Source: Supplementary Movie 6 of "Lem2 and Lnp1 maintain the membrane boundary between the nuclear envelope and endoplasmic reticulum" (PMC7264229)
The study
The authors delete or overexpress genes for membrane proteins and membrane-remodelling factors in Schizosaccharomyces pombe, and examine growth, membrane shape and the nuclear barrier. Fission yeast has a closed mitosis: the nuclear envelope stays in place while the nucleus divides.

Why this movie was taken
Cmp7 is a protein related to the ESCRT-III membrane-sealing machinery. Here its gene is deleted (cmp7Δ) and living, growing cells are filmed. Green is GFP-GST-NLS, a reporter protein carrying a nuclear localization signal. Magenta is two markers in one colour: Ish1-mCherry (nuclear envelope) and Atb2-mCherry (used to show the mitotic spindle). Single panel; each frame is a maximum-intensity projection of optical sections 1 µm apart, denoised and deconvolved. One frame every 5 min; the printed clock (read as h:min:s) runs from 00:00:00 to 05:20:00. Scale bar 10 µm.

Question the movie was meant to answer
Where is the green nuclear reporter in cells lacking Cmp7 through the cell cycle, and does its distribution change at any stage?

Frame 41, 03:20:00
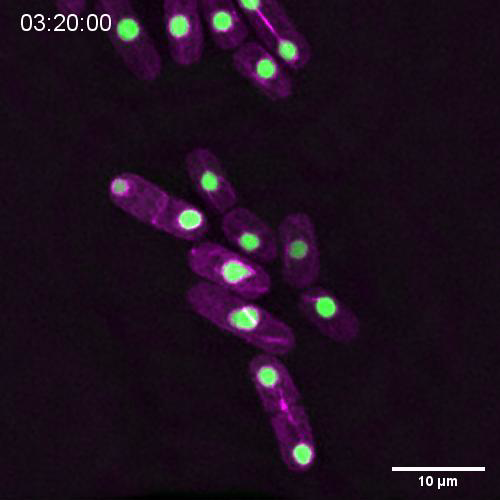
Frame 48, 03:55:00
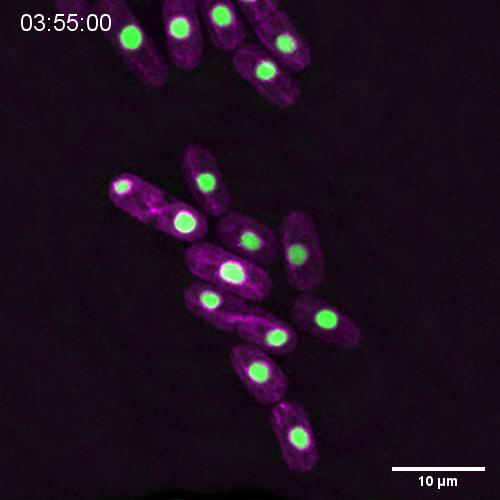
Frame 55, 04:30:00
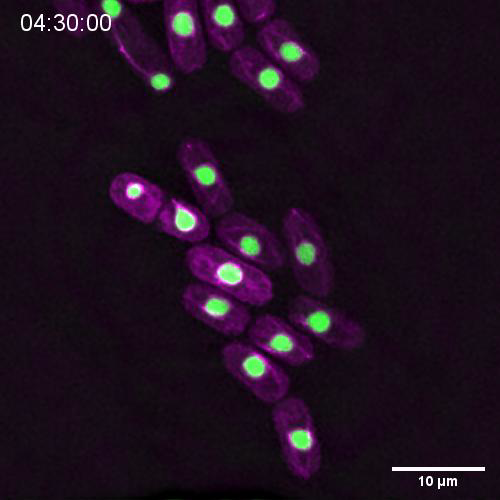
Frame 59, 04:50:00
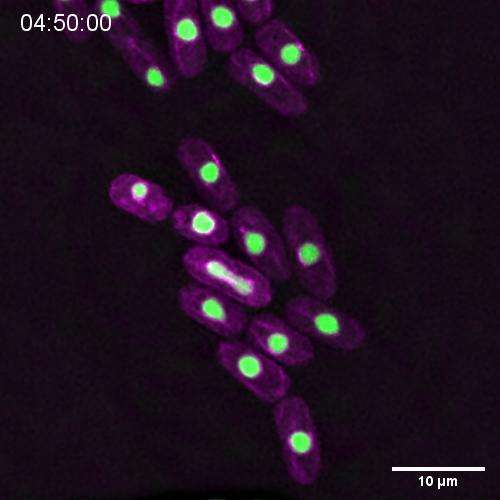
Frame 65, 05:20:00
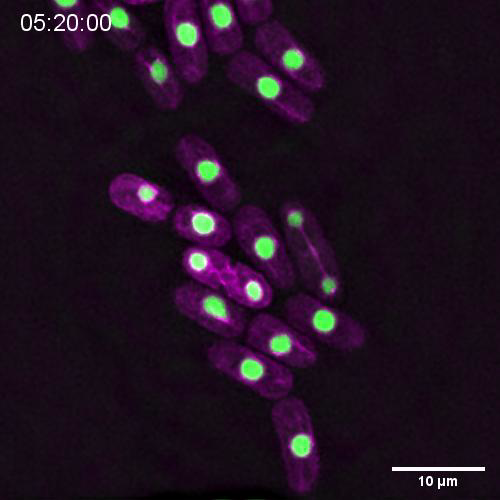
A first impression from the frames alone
Unequal nuclear division produces a persistently undersized nucleus, before any reporter leak. Seen: at frame 39 the nucleus is already splitting unequally, one half with roughly half the projected area of the other and both halves still filled. The small daughter dims only at frame 41. It refills by about frame 48 yet barely enlarges by frame 65, although it lies in the longer of the two cells. Established: nuclear size in fission yeast normally scales with cell volume and a low ratio is usually corrected. Inference: restored import is not enough to restore size. Candidates are unequal chromosome segregation (a cut- or lagging-type error), loss of nuclear proteins that set osmotic volume, limited membrane supply to this nucleus, or a slow chronic leak. The order of events argues against leak-driven shrinkage as the origin, which suggests a Cmp7-linked or chance defect in nuclear partitioning separate from sealing.

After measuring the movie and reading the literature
Lopsided nuclear division leaves one small nucleus
In 1 of 9 scored divisions of yeast lacking Cmp7, the nucleus split about one quarter to three quarters by volume before the smaller half visibly lost its contents for some 25 minutes, and that half was still undersized two hours later.

A fission yeast nucleus normally divides inside its envelope into two equal daughters. In 1 of 9 scored cmp7Δ divisions it did not. What caused this is untested: the movie has no DNA marker and no 3D data, and one event cannot set a rate.

The spindle formed inside a filled nucleus (frames 36-38). At frame 39 the lobes measured 178 and 369 pixels, at frame 40 164 and 353, all bright; as spheres, about a quarter against three quarters. At frame 41 the small daughter dimmed, from 220 to 103 by frame 43, and refilled by about frame 48. So the split came before the large visible leak. Because GFP is saturated, a small earlier loss could be hidden, and the paper's own average dips 5 min after division.

The other eight cmp7Δ divisions gave about 0.8-0.99, and about 23 divisions in wild type and single mutants 0.83-0.99. A similar unequal division occurs once in lem2Δlnp1Δ, ratio 0.45, but there the leak accompanies the split. The counts do not separate cmp7Δ from chance.

Leak and unequal size are separable: one cmp7Δ and one lem2Δ daughter dim strongly after near-equal divisions. The dim cmp7Δ daughter does have a lower nuclear-to-cell ratio than its sister, so leakage may still hold nuclear size down.

Does the small nucleus recover? Evidence is mixed. From frame 40 its volume rose only about 11%. From frame 50, after refilling, it rose about 43% while its cell grew 16%, a slope of 0.050 (0.034-0.085), close to the normal ratio in this movie and to the passive growth model (PMC9410708). An earlier automatic fit, spoiled by bad outlines, gave 0.014-0.020. At the end the ratio was still about half normal. Growth-limited correction is plausible; a special import or membrane deficit is not required but not excluded.

The paper reports and plots slight end-of-mitosis leakage in cmp7Δ; I found no mention of the unequal division. I did not open Supplementary Figs 4 and 12 or the main figures as images. The nearest paper opened, PMC6899009, already describes rare asymmetric nuclear division and later correction in wild-type fission yeast. What remains new is a single cmp7Δ example with a large leak confined to the small daughter.

Verdict: a real single event, a new case of a known kind. Chance or missegregation is likelier than a dedicated Cmp7 role; hundreds of divisions with a DNA marker beside wild type would decide.

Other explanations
(1) Unequal chromosome segregation caused the split. For: large and small daughter nuclei are a known missegregation phenotype (abstract); large lobe at f39 contains spindle signal. Against: no DNA marker; N/C ratio is reported not to be set by DNA amount. 0.4; compatible with the best reading. (2) Leak-driven shrinkage as origin. For: saturation could hide a small early leak, and in lem2Δlnp1Δ leak and unequal split coincide. Against: twofold area difference with both lobes bright; equal nuclei in other leaking divisions. 0.06. (3) Slow leak or lost nuclear proteins holding size down afterwards. For: the chronically dim f28 daughter has N/C 0.031-0.036 vs 0.053-0.064 in its sister; little net growth since f40. Against: this nucleus refilled to mean 204-219. 0.35 as a contributor. (4) Cmp7-specific partition defect. For: 1 of 9 vs 0 of 5 WT. Against: 8 of 9 normal; similar event in lem2Δlnp1Δ; count not distinguishable from chance. 0.2. (5) Limited membrane supply to this nucleus. Against: proportionate growth from f50. For: little net growth since f40. 0.2, no membrane test. (6) Projection, focus or saturation artefact. 0.03: difference persists 26 frames and is in both channels.

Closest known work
Nearest: PMC6899009 (opened, passages): wild-type S. pombe rarely undergo asymmetric nuclear division; aberrant N/C ratios (44 WT cells) correct, generally within about a cycle. Same: unequal nuclear division, low N/C. What is left as new: one example in cmp7Δ, a large leak confined to the small daughter, and persistence at about half normal N/C to the end of the film. PMC9410708 (opened, passages): passive growth-linked correction in pom1Δ, where nuclei are equal and cells unequal. PMC6478680 (opened, searched words gave no match; abstract): Lem2 and Lnp1 affect nuclear size by membrane flow. PMC13169360 (opened, passages): Cmp7-dependent Alx1 at the mitotic envelope hole; no nuclear size in passages read. Abstracts only: PMC6553542 (large and small daughter nuclei); PMC4813296 (envelope expansion and segregation).

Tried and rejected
Low-threshold birth tracking failed in Movie 1, so that movie has no denominator. Stricter pairing lists duplicates, pre-separation lobes and edge cases; I excluded edge-cut pairs (including a cmp7Δ pair at f41 with ratio 0.62, one nucleus at the image edge), so counts are approximate. The f54 cmp7Δ pair reads 0.80 before separation and 0.79-0.98 afterwards with its sister near the edge. The automatic regression in a check (slopes 0.020 and 0.014) was replaced by a fit to 11 hand-chosen frames; this choice favours the homeostasis reading. Rim radius too coarse for rates. The large sister's cell outline failed after f57. Integrated GFP was not possible because of saturation. 'Restored import cannot restore size' is neither proved nor excluded within this film.

